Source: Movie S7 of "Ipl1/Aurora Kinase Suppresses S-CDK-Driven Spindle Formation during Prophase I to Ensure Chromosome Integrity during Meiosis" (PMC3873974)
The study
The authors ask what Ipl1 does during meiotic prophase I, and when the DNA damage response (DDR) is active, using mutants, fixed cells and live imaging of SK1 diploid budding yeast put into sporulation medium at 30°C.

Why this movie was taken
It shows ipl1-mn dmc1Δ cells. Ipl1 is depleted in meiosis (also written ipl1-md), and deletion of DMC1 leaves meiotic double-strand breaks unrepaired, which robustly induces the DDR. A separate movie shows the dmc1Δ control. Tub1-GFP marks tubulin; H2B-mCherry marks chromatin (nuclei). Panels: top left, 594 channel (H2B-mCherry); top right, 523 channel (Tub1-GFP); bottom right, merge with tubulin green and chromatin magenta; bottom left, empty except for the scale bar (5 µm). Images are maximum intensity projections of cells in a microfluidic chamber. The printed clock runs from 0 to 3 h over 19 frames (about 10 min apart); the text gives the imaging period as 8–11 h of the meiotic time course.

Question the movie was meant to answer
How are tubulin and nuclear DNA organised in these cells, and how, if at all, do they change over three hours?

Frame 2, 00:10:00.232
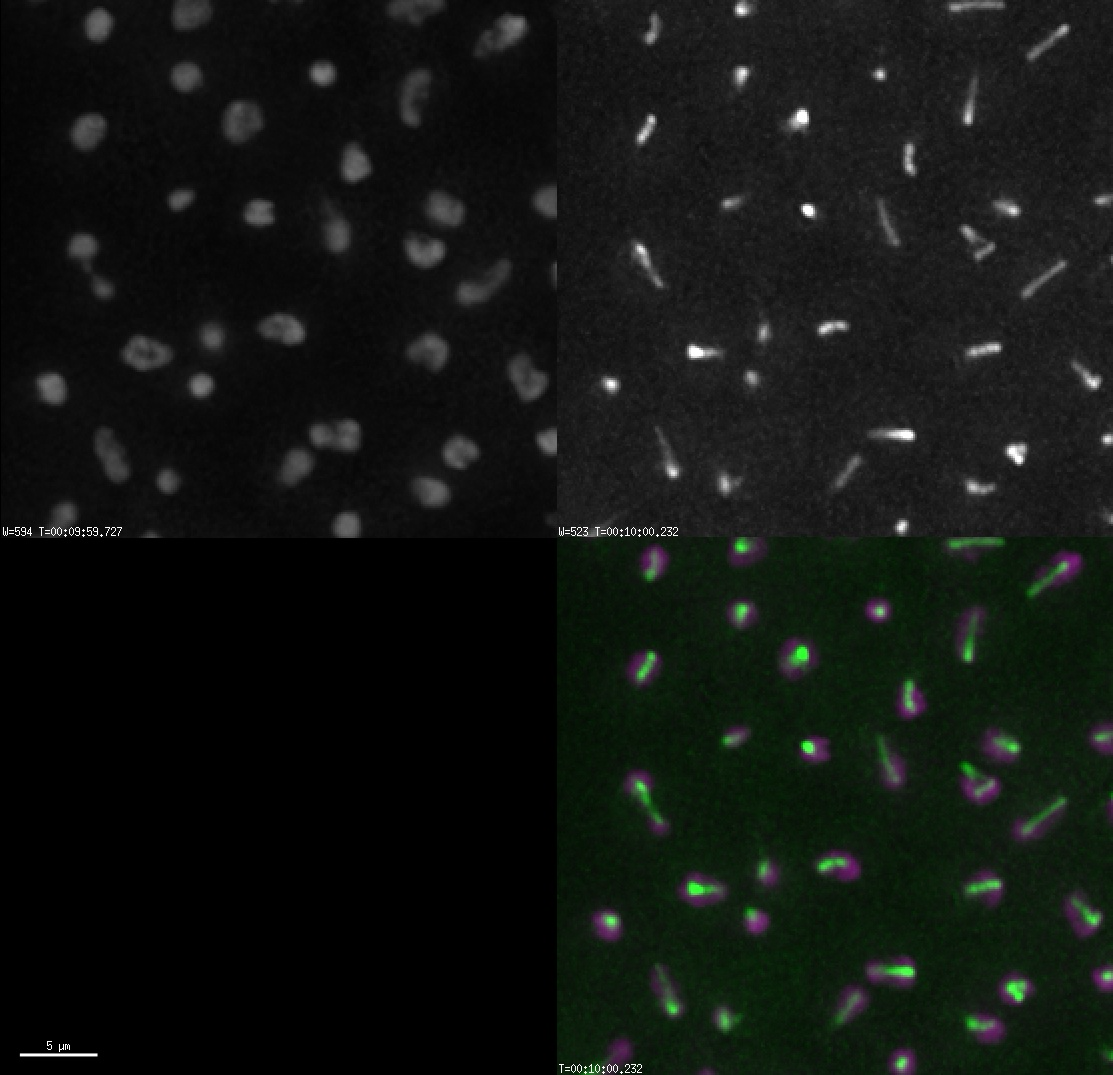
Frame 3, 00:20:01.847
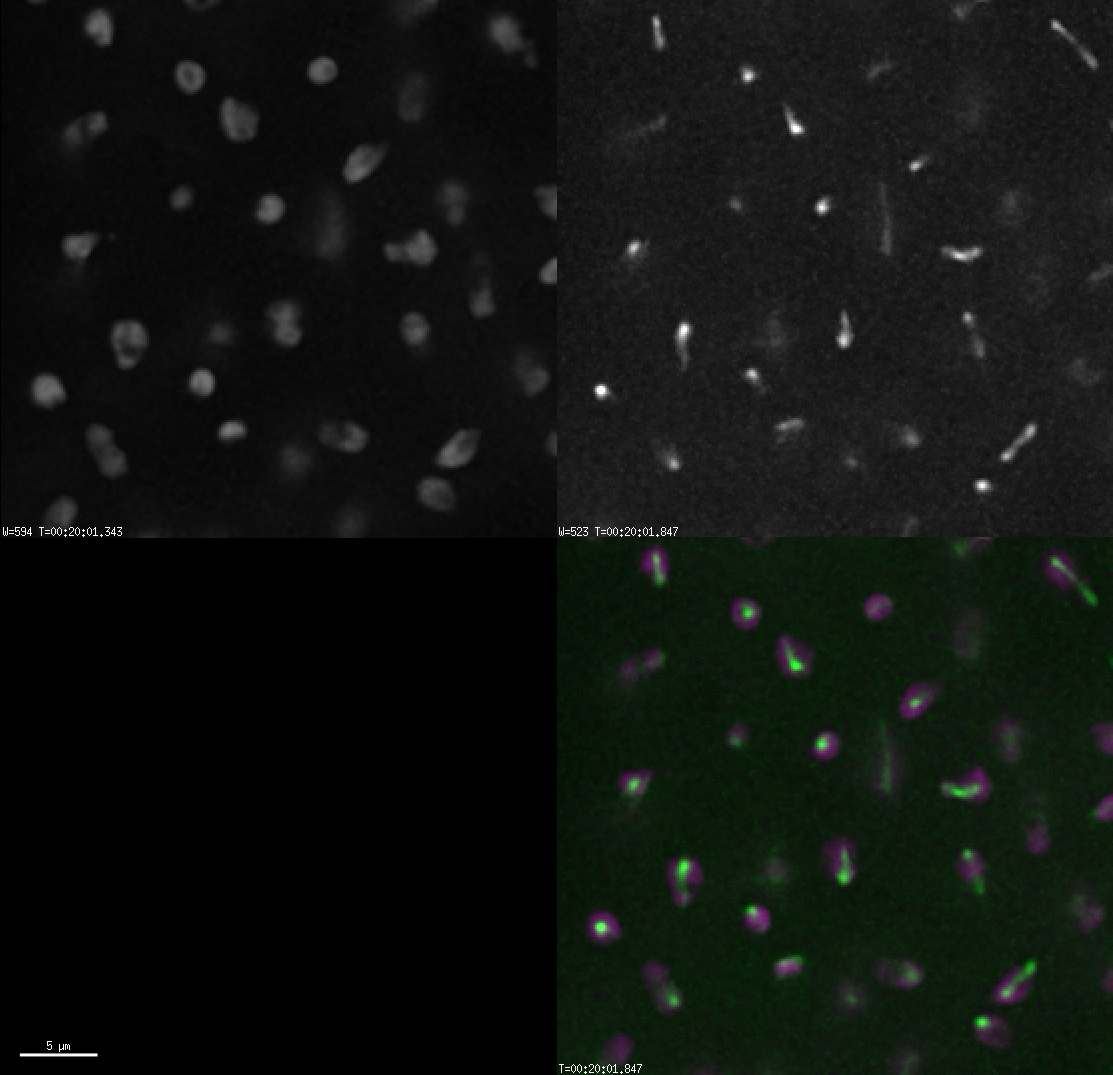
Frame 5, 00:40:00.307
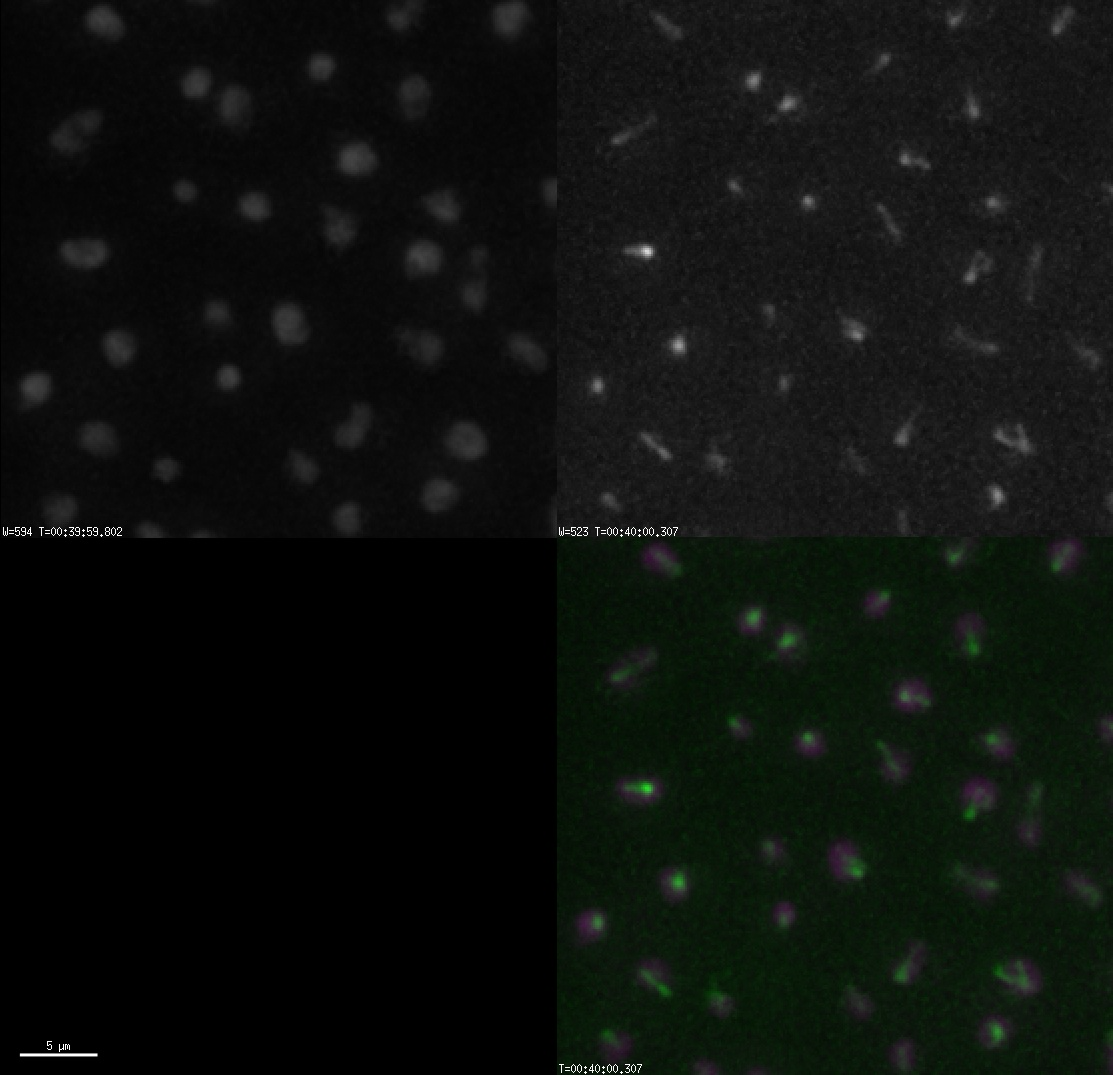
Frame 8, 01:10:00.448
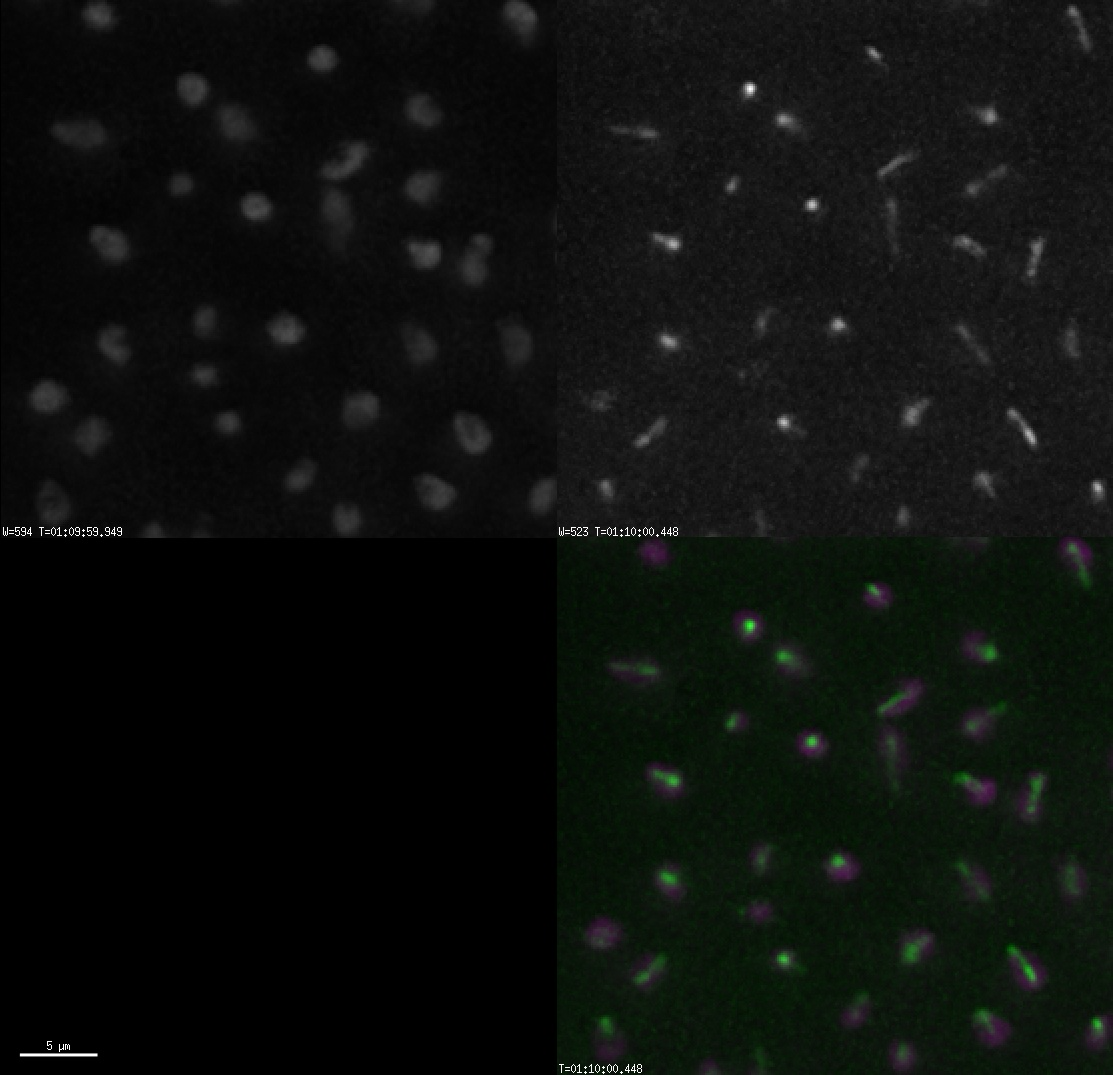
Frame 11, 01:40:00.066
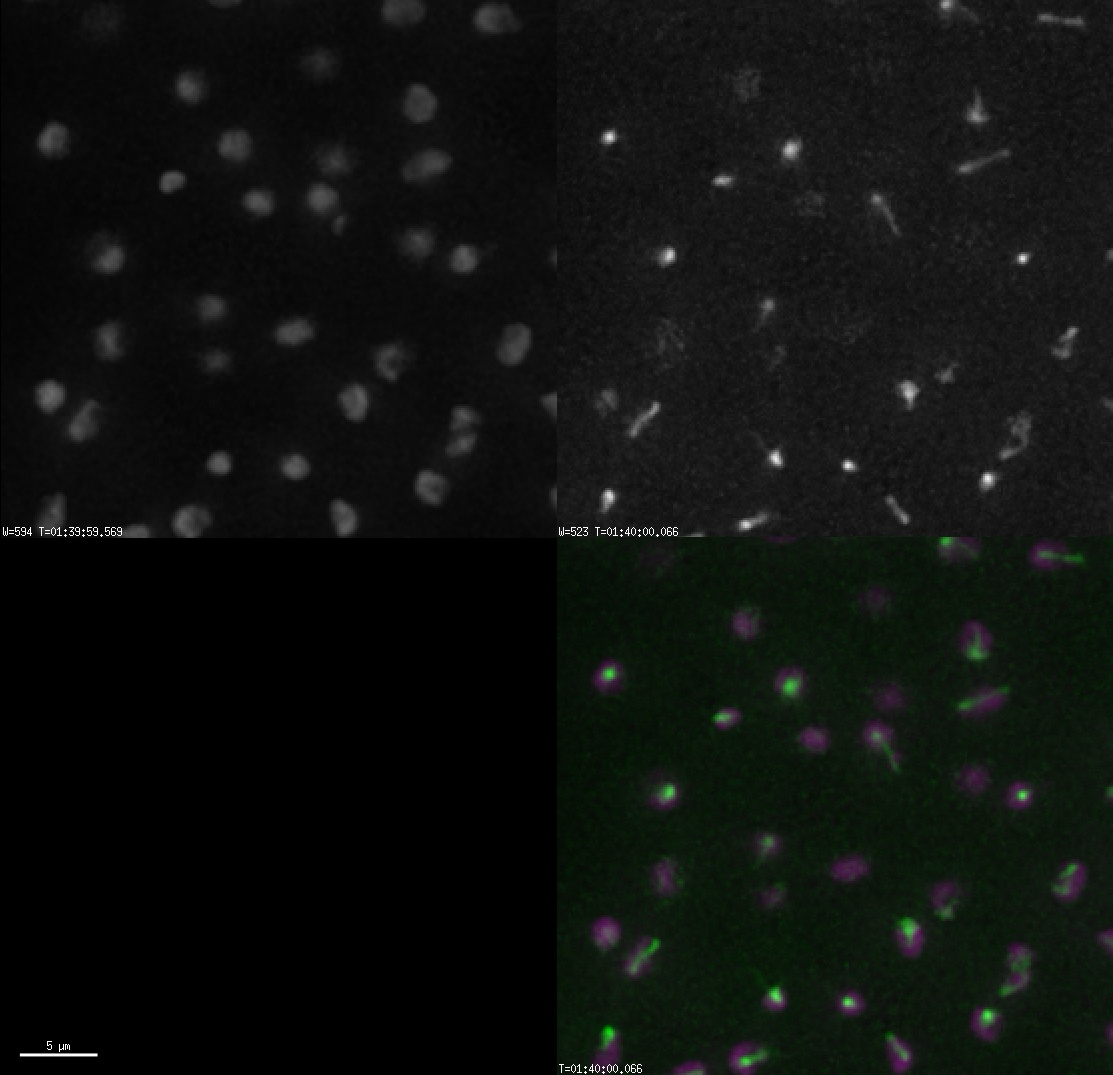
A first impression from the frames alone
Chromatin parts into unequal masses and rejoins instead of completing division. In the frames, H2B-mCherry masses move about 2-3 µm apart along a tubulin array and become one mass again within about 10-30 min. Reunion tends to coincide with the array shortening. Budding yeast nuclei divide inside an intact envelope, so my inference is that an unstable premature spindle stretches a closed nucleus, which recoils when the array fails. The background predicts arrest, not reversible nuclear parting. An early arrested nucleus could look segregated in fixed cells yet later be whole.

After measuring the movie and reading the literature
Stretched nuclei round up when premature spindles shorten
In yeast cells stuck before the first meiotic division and lacking Aurora kinase, an early-forming spindle pulls the nucleus into a large and a small lobe that can become one mass again when the spindle shortens, as the source paper itself describes and illustrates.

Three limits come first. Of the reader's four named nuclei, two are fair examples, one is confounded by blur and one keeps its lobe to the end. Automatic nuclear shape does not significantly separate this movie from its matched dmc1Δ control: 16 of 30 tracks elongate and round up within 30 minutes, against 2 of 10 (p=0.08), and elongated frames are 43/485 against 6/104 (p=0.43). The control has few, crowded nuclei, some bent. And the tests of mechanism cannot be run here: no envelope marker, no fast 3D imaging, no microtubule depolymerisation.

What is seen still supports a narrower claim. The dmc1Δ control has tubulin dots; Ipl1-depleted cells have rods. The left nucleus is a dumbbell in frame 2, lobes about 2.9 µm apart, the smaller with about a quarter of the signal, and is one nucleus by frames 3-4. In Movie S8, same genotype, a small mass lies at the far end of the spindle, two-mass frames 1 and 5 survive all six thresholds, and the nucleus is compact in frames 6 and 9-13, when tubulin is short. Later cycles return only to bilobed or bent shapes. Most parted nuclei stay bridged, so parting is usually stretching, not division.

Across the main movie, longer tubulin goes with longer nuclei (rho 0.52), and frame-to-frame changes are weakly coupled (0.27 over 392 links); 30% of nuclei fail to shorten when tubulin clearly shortens. A sharp spindle-length threshold that I first read from S8 depended on segmentation and is withdrawn. S8 signal also halves and recovers, so exact conservation is not shown.

The best explanation is a premature, unstable spindle stretching a connected nucleus that becomes compact as the spindle shortens, about 85% for the S8 cell and the dumbbell. Elastic recoil of a closed envelope is untested; spindle pull or chromatin tethers would look alike.

The source paper already reports this. It describes elongation-collapse coordinated with 'nuclear separation and relapse' in ndt80Δ ipl1-md and elongation with attempts at nuclear separation in ipl1-md dmc1Δ, and Fig. 5F prints the full unequal, reversible sequence. Fig. 3C shows the milder ndt80Δ form. The nearest outside result opened is fission yeast with restricted envelope expansion, where separated chromosomes re-associate. Little is left as new: rough lobe sizes from two cells. The result is ordinary for this paper and scores low.

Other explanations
1. Focus or depth change: for, blur in frame 3, dim frames 3-9, S8 total signal falling by half and recovering; against, a small lobe sits at the end of one spindle and is absent when tubulin is a spot. About 10% as the general cause; more for the frame-4 example.
2. Rotation of a bent or lobed nucleus in projection: for, S8 frames 14, 18, 19 are bent shapes, and dmc1Δ without spindles also has bent nuclei that change aspect. About 30% for any single automatic S7 event; about 5% for the S7 frame-2 dumbbell.
3. Neighbouring nucleus: against, one tubulin rod spans both masses in S8 and the dumbbell. About 3%; it may explain S6 lobes in the crowded cluster.
4. True division and fusion of two nuclei: no envelope marker, untested; about 3%.
5. Red is not only chromatin: the listed strains carry PDS1-tdTomato. Caveat, not an explanation.
6. Active pull by the shortening spindle, or tethers of cohesin or unresolved DNA, instead of envelope recoil: not excluded; about 40% together for the mechanism.

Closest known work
PMC3873974 (source; passages and figures opened): same genotype, same cycles, same basic reading; only the elastic closed-envelope inference is added by the first reader. PMC4813296 (opened, abstract passage read): in fission yeast closed mitosis with blocked envelope expansion, chromosomes are only transiently separated and sister chromatids re-associate; same kind of reversal, different organism, stage and cause. PMC2938479 (opened passages): regional chromosome stretching and recoil in budding yeast anaphase under residual cohesion; local and part of successful separation. PMC3584997 (opened, abstract passages): S-phase and mitotic CDK control spindle elongation; no reversal in what was read. Left as new: rough lobe sizes only.

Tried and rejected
S8 length cut-off of about 3.2 µm: rejected on threshold sensitivity. 'Five episodes, each followed by one mass' in S8: narrowed, since several returns are bilobed. Lobe share of 8-21% depends on one threshold. Automatic elongation as a proxy for parting: does not separate S7 from dmc1Δ. S6 tubulin lengths above 2.5 µm conflict with the dots seen by eye and were not used. First S3/S4 counts were cut by a size filter, repeated with a wider one. Template match for S8 inside S7: no fixed-position match, but a re-centred crop would be missed, so independence from S7 is not proven. Frame-4 integrated signal included neighbours. One script failed. S1, S2, S5 and S9-S12 not opened (five-movie limit).

